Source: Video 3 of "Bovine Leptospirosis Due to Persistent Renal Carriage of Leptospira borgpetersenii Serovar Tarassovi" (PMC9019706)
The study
The authors cultured a Leptospira borgpetersenii isolate, strain MN900 (serovar Tarassovi), from the urine of a U.S. dairy cow. They classified it by genome sequencing and serotyping, and compared its form, movement, proteins and lipopolysaccharide with those of two other strains of the same species.

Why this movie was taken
It is one of three motility recordings, one per strain. By the text and file order this one is the comparison strain LR131 (serogroup Ballum); the frames carry no label, so this rests on the numbering. Bacteria were grown in liquid HAN medium at 29°C to mid-late log phase (1–3 × 10^8 per ml), and 10 µl was put on a glass slide under a coverslip. Single dark-field view, no stain or fluorescent marker: bacteria scatter light and look bright on a dark background. 237 frames; frame interval, scale and magnification of the video are not stated.

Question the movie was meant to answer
What shape do cells of this strain have, and how, if at all, do they move?

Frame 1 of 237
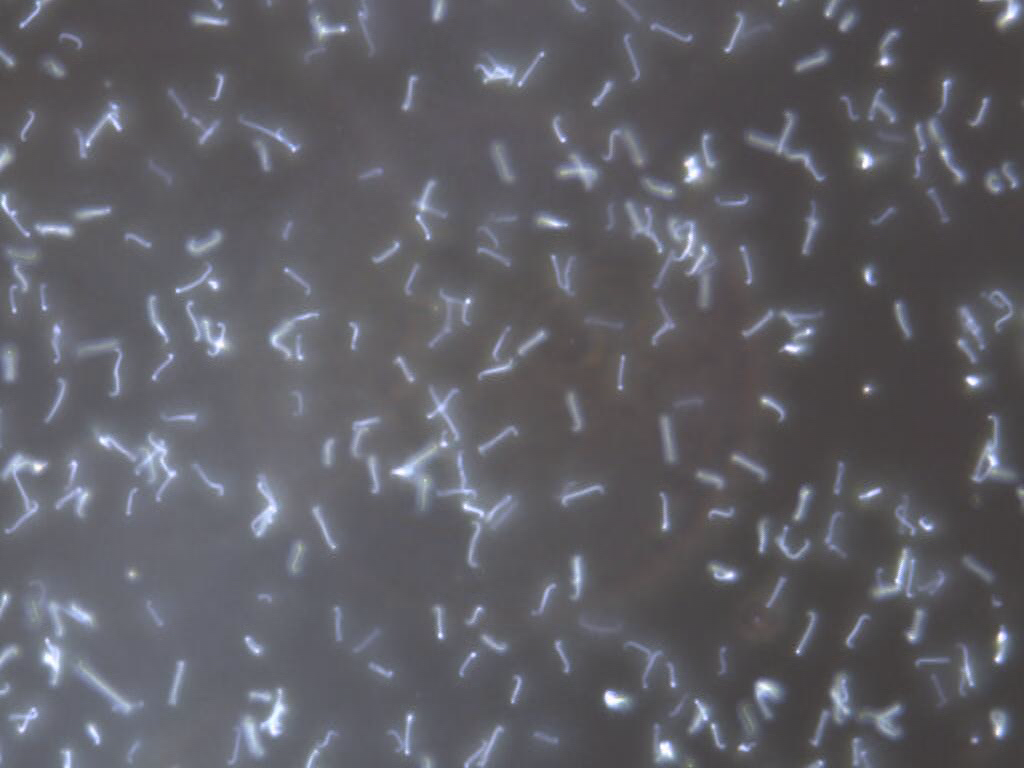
These are cells of Leptospira borgpetersenii, by file order probably strain LR131, lying in a thin film of liquid medium and seen unstained by the light they scatter. Known from other work, each cell is a thin, tightly coiled spirochete whose motors sit inside the envelope: one periplasmic flagellum is anchored near each pole, and ion flow drives its rotation. The flagella bend the cell ends and make them gyrate while the coiled body counter-rotates. In other Leptospira, a swimming cell carries a spiral leading end and a hooked trailing end, whereas matching ends tend to leave the cell spinning in place. The movie asks which shapes this strain takes and whether its cells rotate, flex or travel.

The culture is dense, and most cells are separate, with fairly straight shafts. Many bend into a hook at one end, and some at both, giving J, C and S outlines; others look straight, perhaps because their hooks point along the line of sight. The fine body coil is not resolved. Bright tips may be hooks seen end-on or gyrating ends. Broad, hazy cells lie out of focus, so they are not truly thicker. Some cells cross or cluster, but adhesion cannot be told from overlap. One frame cannot establish motility.

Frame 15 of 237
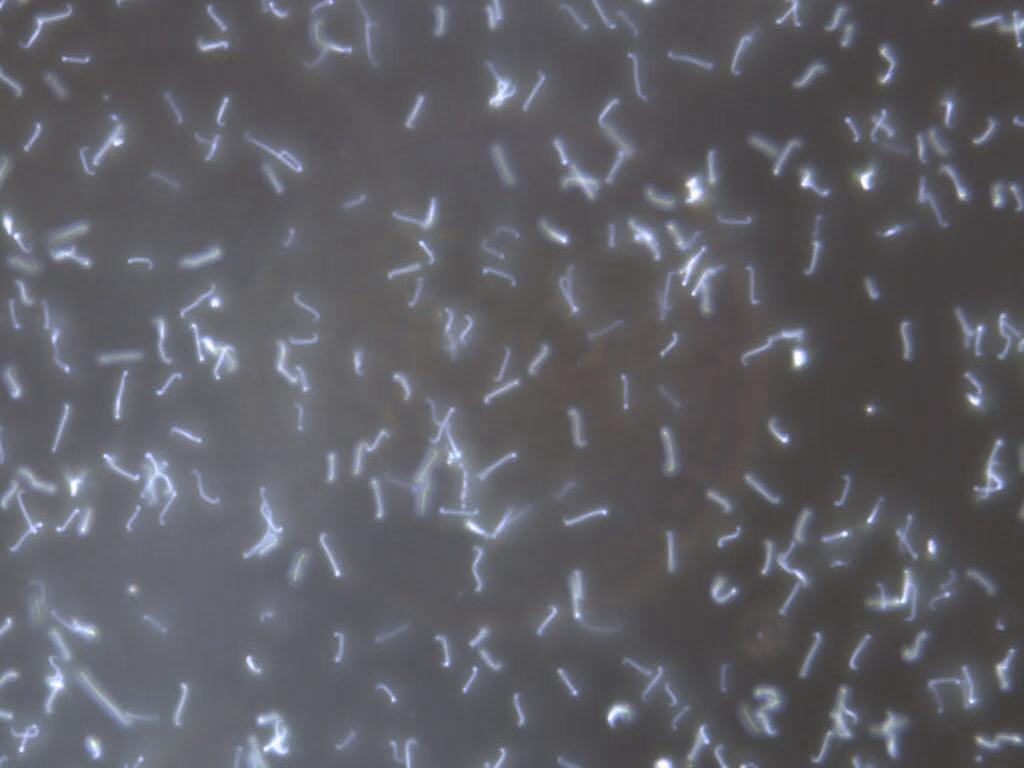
The cells are actively gyrating but mostly staying put, so the flagellar motors are running without giving most of them much net travel. Individual cells switch back and forth between straight, hooked, C and S outlines within a few frames. One short cell goes from a shallow S to an arch, then a cup, then an arch again, while another shows its end hook opening into a loop. Hooks that vanish and reappear are what a bent end would show as it turns about the cell axis, though true bending probably contributes. Rotation rate and handedness cannot be read at this sampling.

One faint, out-of-focus straight cell is an exception: it swims. Relative to the drifting cells and specks it gains nearly a body length, and its course curves as its body turns by about 45 degrees, so it keeps moving roughly along its own axis. Flow would not readily steer a cell that way; flagellar thrust would.

Most in-focus cells shift by up to about half a body length in a shared direction, and small inert-looking specks shift with them, so this part is fluid flow. Some out-of-focus cells lag, probably in slower liquid nearer the glass. A bent cluster resolves into separate cells, favouring overlap over firm adhesion there.

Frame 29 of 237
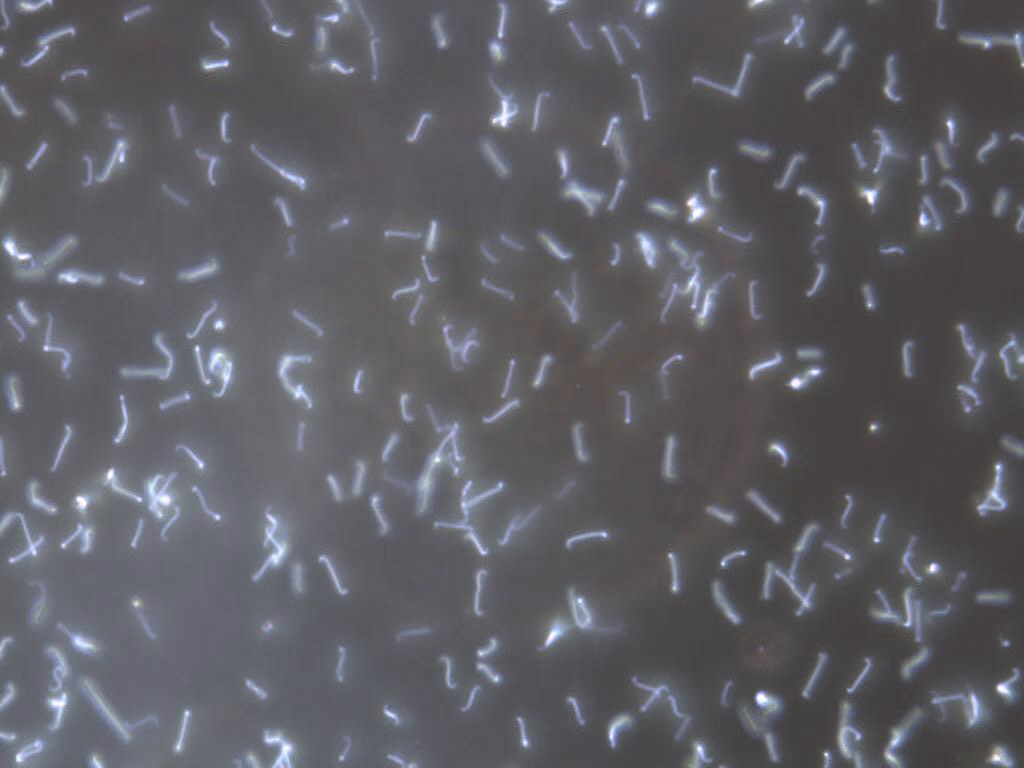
The cells keep gyrating in place, while one swims. A straight, out-of-focus cell, the one already on a curved course, advances steadily along its own long axis by more than half a body length until its end reaches a hooked neighbour. Its body has kept turning with its heading, and neither that neighbour nor another out-of-focus cell nearby shows a matching shift. This fits flagellar thrust better than a local current at its depth. It slows at the neighbour; contact may be stopping it, but overlap at different depths would look similar.

Elsewhere, shape changes dominate. The short arch-and-cup cell looks nearly straight over the later frames without leaving its position. Either its bend has turned into the line of sight or its ends have relaxed. A bright group that looked joined separates into distinct cells, again favouring overlap over adhesion. The shared drift continues at essentially the same rate as before, with the inert-looking speck in it, so the flow is steady and does not explain the reshaping. Most cells probably lack the sustained end-to-end asymmetry that, in other Leptospira, accompanies directed swimming.

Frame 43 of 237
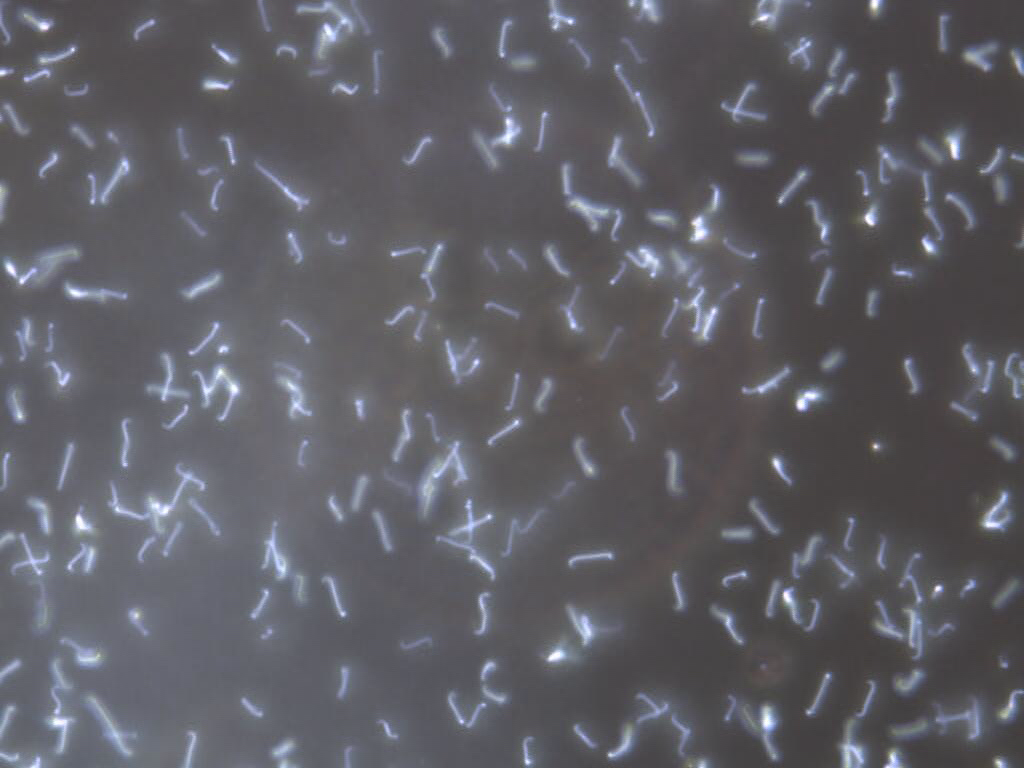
The cells keep their motors running, and a few now slide along their own axes far enough to pass neighbours. The clearest is a short, hazy rod that has come clear of a bright group: it glides along its axis, across the drift, by about 0.7 body length relative to the inert-looking speck, and its body begins to tilt as its course starts to curve. Flagellar thrust explains this better than flow.

One straight cell that ended against a hooked neighbour now lies across it, so contact did not stop that swimmer permanently. An L-shaped pair becomes an X as one cell advances by about half a body length relative to its partner, again suggesting that the two lie at different depths.

Most other cells gyrate without comparable travel. A short crescent stays arched for most of the interval, then appears nearly straight, as a bent cell would if its curve turned into the line of sight, though unbending is possible. A longer cell passes through wavy and hooked outlines.

A steady shared drift of up to half a body length also carries the speck, so it is not swimming. Some out-of-focus cells slowly reorient; Brownian rotation or flagellar torque could explain that.

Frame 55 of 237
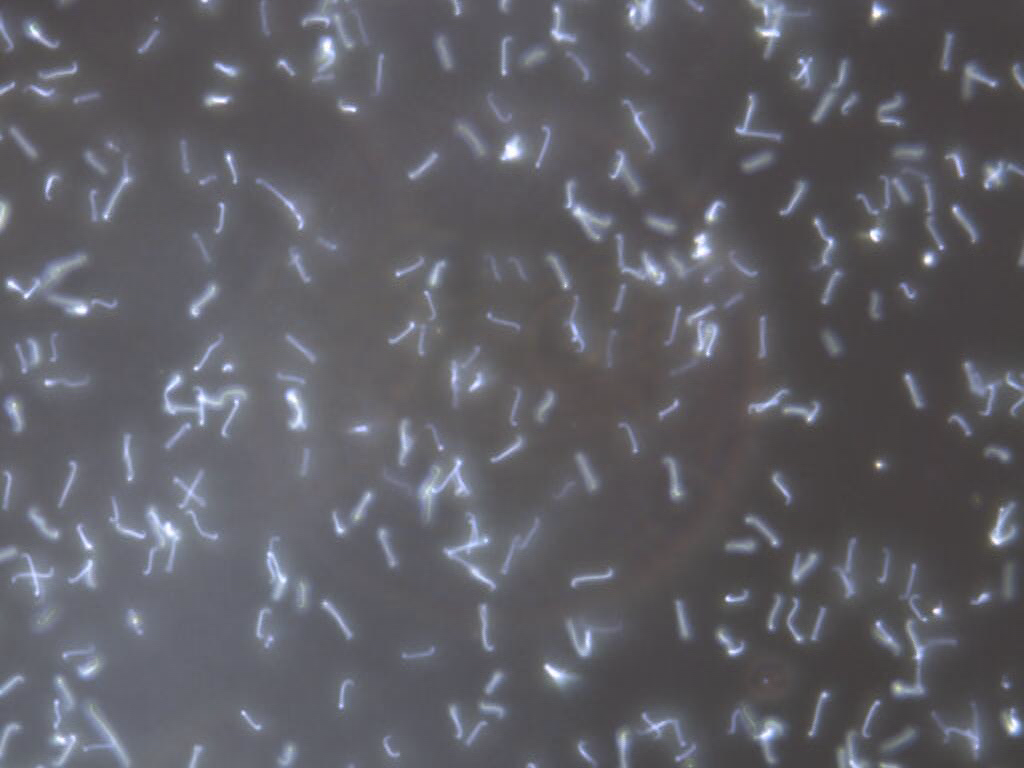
The flagellar motors now drive one cell upstream. The short hazy rod that had been gliding across the drift swings round and heads against it, gaining about a full body length on the drifting cells; it moves backward even against the fixed field of view, while the liquid carries its neighbours forward. Its body turns with its heading, so it stays lined up with its own curved path. Slower liquid near the glass could hold a cell still but could not carry it upstream around a curve.

Most other cells reshape in place. One goes from narrow and wavy through an S and an open hook to a broad C, then back to a narrow zigzag; a neighbour passes from C to nearly straight and back to S. Turning a fixed bend would make outlines recur like this, but the deep C probably also reflects end bending. A compact, very bright cell (or overlapping pair) opens into a long wavy form that later ends in a hook, probably having tipped into the focal plane.

In the crossed pair, one partner slides lengthwise by about a quarter of its length, turning the X back into an L. This supports weak axial thrust without firm attachment, though depth-dependent flow remains possible there. The inert-looking speck again shares the drift with most cells.

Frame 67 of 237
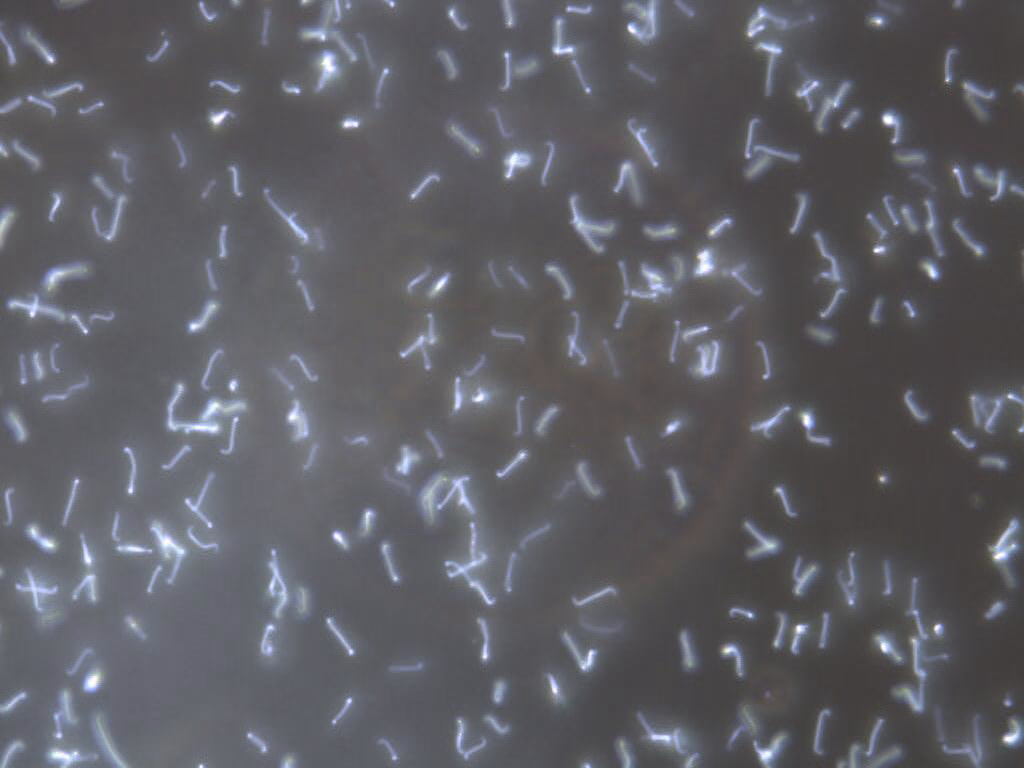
Flagellar thrust keeps the short hazy rod swimming against the drift. It gains nearly another body length along its own axis, still turning the same way, so its course is becoming a broad U-turn. No single current would guide a rod along its own axis through such a bend, so this is the strongest evidence of swimming so far.

Most other cells are still bent or turned without being carried away. A long wavy cell opens into a deep C, folds back to a zigzag, then opens again; a return like this suits rotation plus end bending better than chance tumbling. Another cell goes from a zigzag to a nearly closed loop, then to a bright spot with a short tail, probably as its body swings partly into the line of sight, so gyration is three-dimensional. A neighbour that looked straight gains a hook at one end, then briefly an S, supporting the idea that some straight cells were hiding their bends.

An X-shaped pair slips until its partners cross near their ends, which could be weak thrust. Drift, however, carries an L-shaped pair and the inert-looking speck about a third of a body length, while an out-of-focus cell beside the pair barely moves. Flow therefore differs with depth, so sliding past a neighbour alone is weak evidence for swimming.

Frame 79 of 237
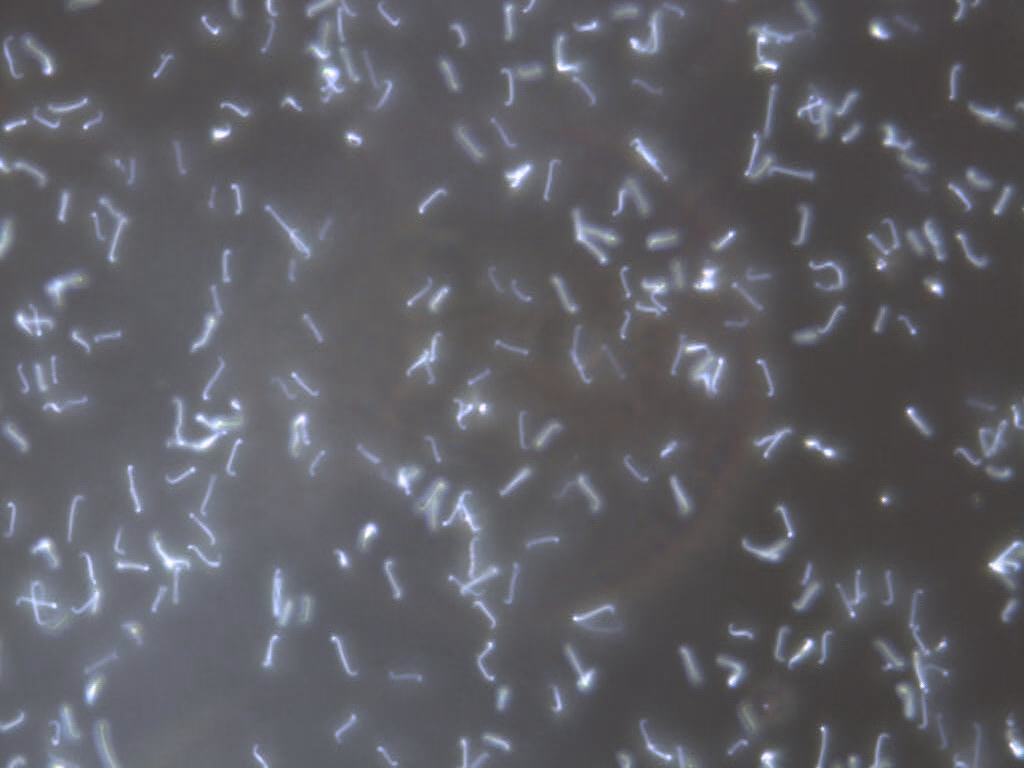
A second cell now swims: a straight, fairly sharp one glides steadily along its own axis, leaving a bright hooked neighbour behind and closing on the L-shaped pair ahead. Those neighbours and the inert-looking speck drift the same way only about half as far, so its gain of roughly 0.4 body length probably comes from flagellar thrust. A faster layer of liquid is still possible, but less likely because its neighbours are in similar focus. Its hooks are not clear enough to show which end leads.

The hazy rod that had curved round against the drift slows as it meets the end of a straight cell. Together they look like one broad cup, although they reached that position separately.

Most cells still gyrate without outpacing the drift. One long cell goes zigzag, deep C, zigzag, then C again, the two Cs about eight frames apart, although sparse sampling could disguise a faster rotation. The cell seen last time as a bright spot with a short tail lengthens into a hooked form, then bunches up brightly again. This supports the earlier reading that its body tips in and out of the focal plane; end bending probably contributes.

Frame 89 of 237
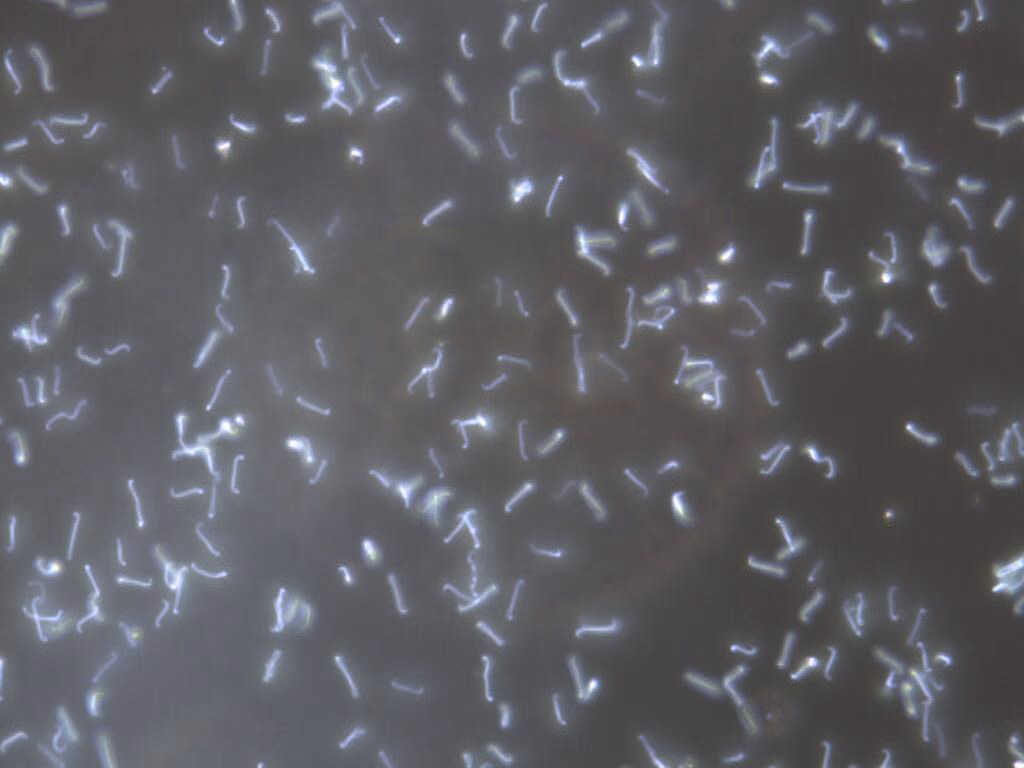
Flagellar thrust keeps the upright straight cell gliding along its own axis. It covers well over twice the distance of its neighbours and the inert-looking speck, and its front end now overlaps the L-shaped pair's upright member. That pair comes apart because its horizontal member has begun to slide along its own axis, across the drift, by about a fifth of its length, so the two were probably never attached. Faster liquid at the first swimmer's depth remains possible, but its steady axial course over two intervals makes it less likely.

Most cells gyrate while drifting about a third of a body length. The deep-C cell folds to a zigzag and opens again more than once, but at uneven gaps, so it shows no fixed rhythm. A cell or overlapping pair seen as two bright spots opens into a wave, bunches into a tight bright loop, then unfolds into an S, as rotation with bending would produce.

The broad cup resolves into its two members as the hazy rod moves off along its own axis by nearly half a body length. Because the rod came from elsewhere before meeting its partner, this is an encounter followed by departure, not a dividing cell coming apart.

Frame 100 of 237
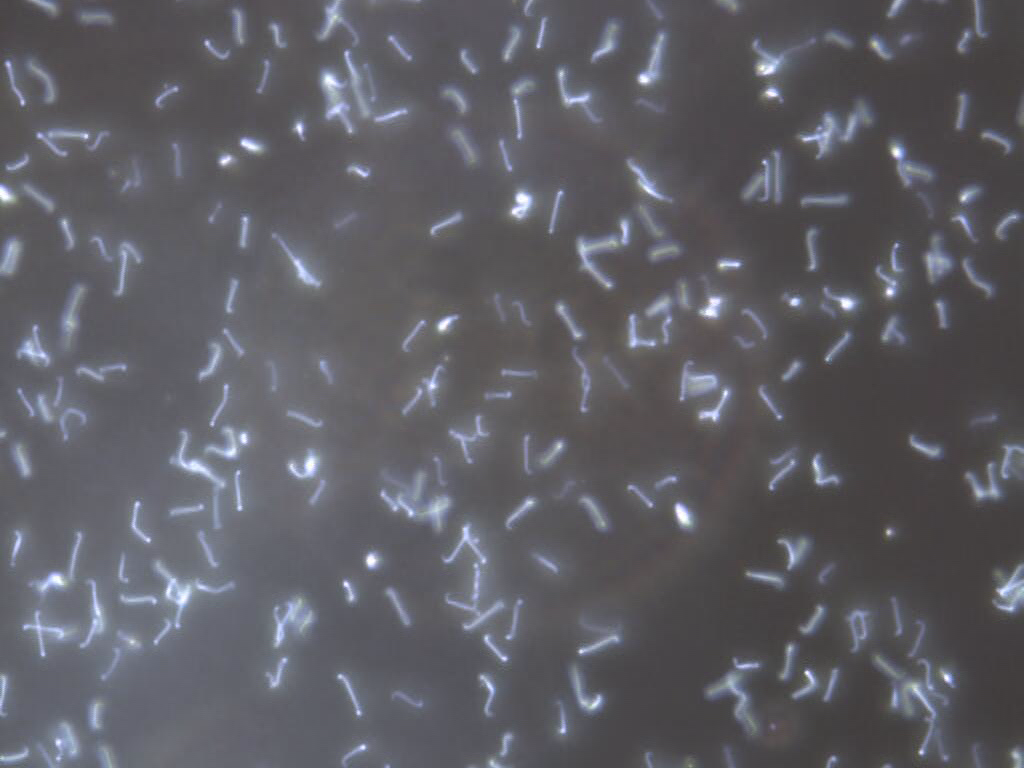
The case for swimming grows stronger, because one in-focus cell travels across the flow. The horizontal member of the former L-shaped pair slides steadily along its own axis by more than a quarter of its length, at right angles to the drift that carries the inert-looking speck and its upright neighbour. Flagellar thrust explains this better than faster liquid. In several frames its trailing end shows a small hook while its leading end looks straight, which fits the hooked trailing end known in other swimming Leptospira (PMC8837006), although the coil of the leading end is not resolved. The earlier upright swimmer again covers more than twice the drift distance and slides beside the pair's upright member, so overlap did not stop it.

Most cells still turn or bend without travelling. A short hooked cell straightens, then shortens progressively to a bright spot, as expected when a body tips end-on; elsewhere, bright compact cells lengthen into rods, the opposite tilt. The wavy S cell bunches up, forms an arched loop, then folds to an L. End bending probably adds to rotation there, since its ends swing relative to each other.

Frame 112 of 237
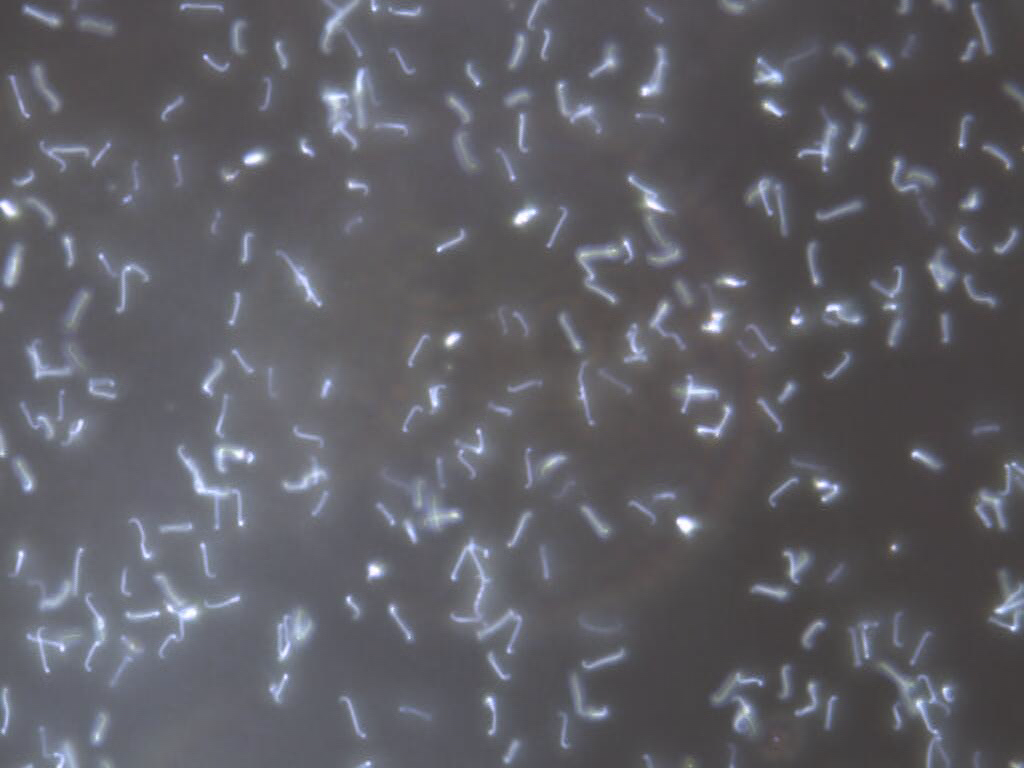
Both swimmers keep going, so flagellar thrust is persistent in these cells. The upright one comes free of its parallel neighbours and gains about 0.3 body length on the drift along its own axis. The horizontal one slides on across the drift by about a fifth of its length, and its axis tilts as its course bends. The parallel group turns slightly in the same sense, so a local swirl may add to that turning, but it would not supply the forward slide.

Most other cells are turned and bent in place. A cell overlapping a hazy rod shows a bright tip, lengthens into a hook, then regains the bright tip about eight frames later. A nearby compact cell goes from spot to short rod to small arch, then back to rod and spot over the same span. Turning hooked ends would do this, but sparse sampling could disguise faster rotation.

Another J-shaped cell stretches into an S, holds it for several frames, then quickly folds into a tight bright bundle. End bending probably combines there with tilting into the line of sight. Most cells and the inert-looking speck drift about a third of a body length.

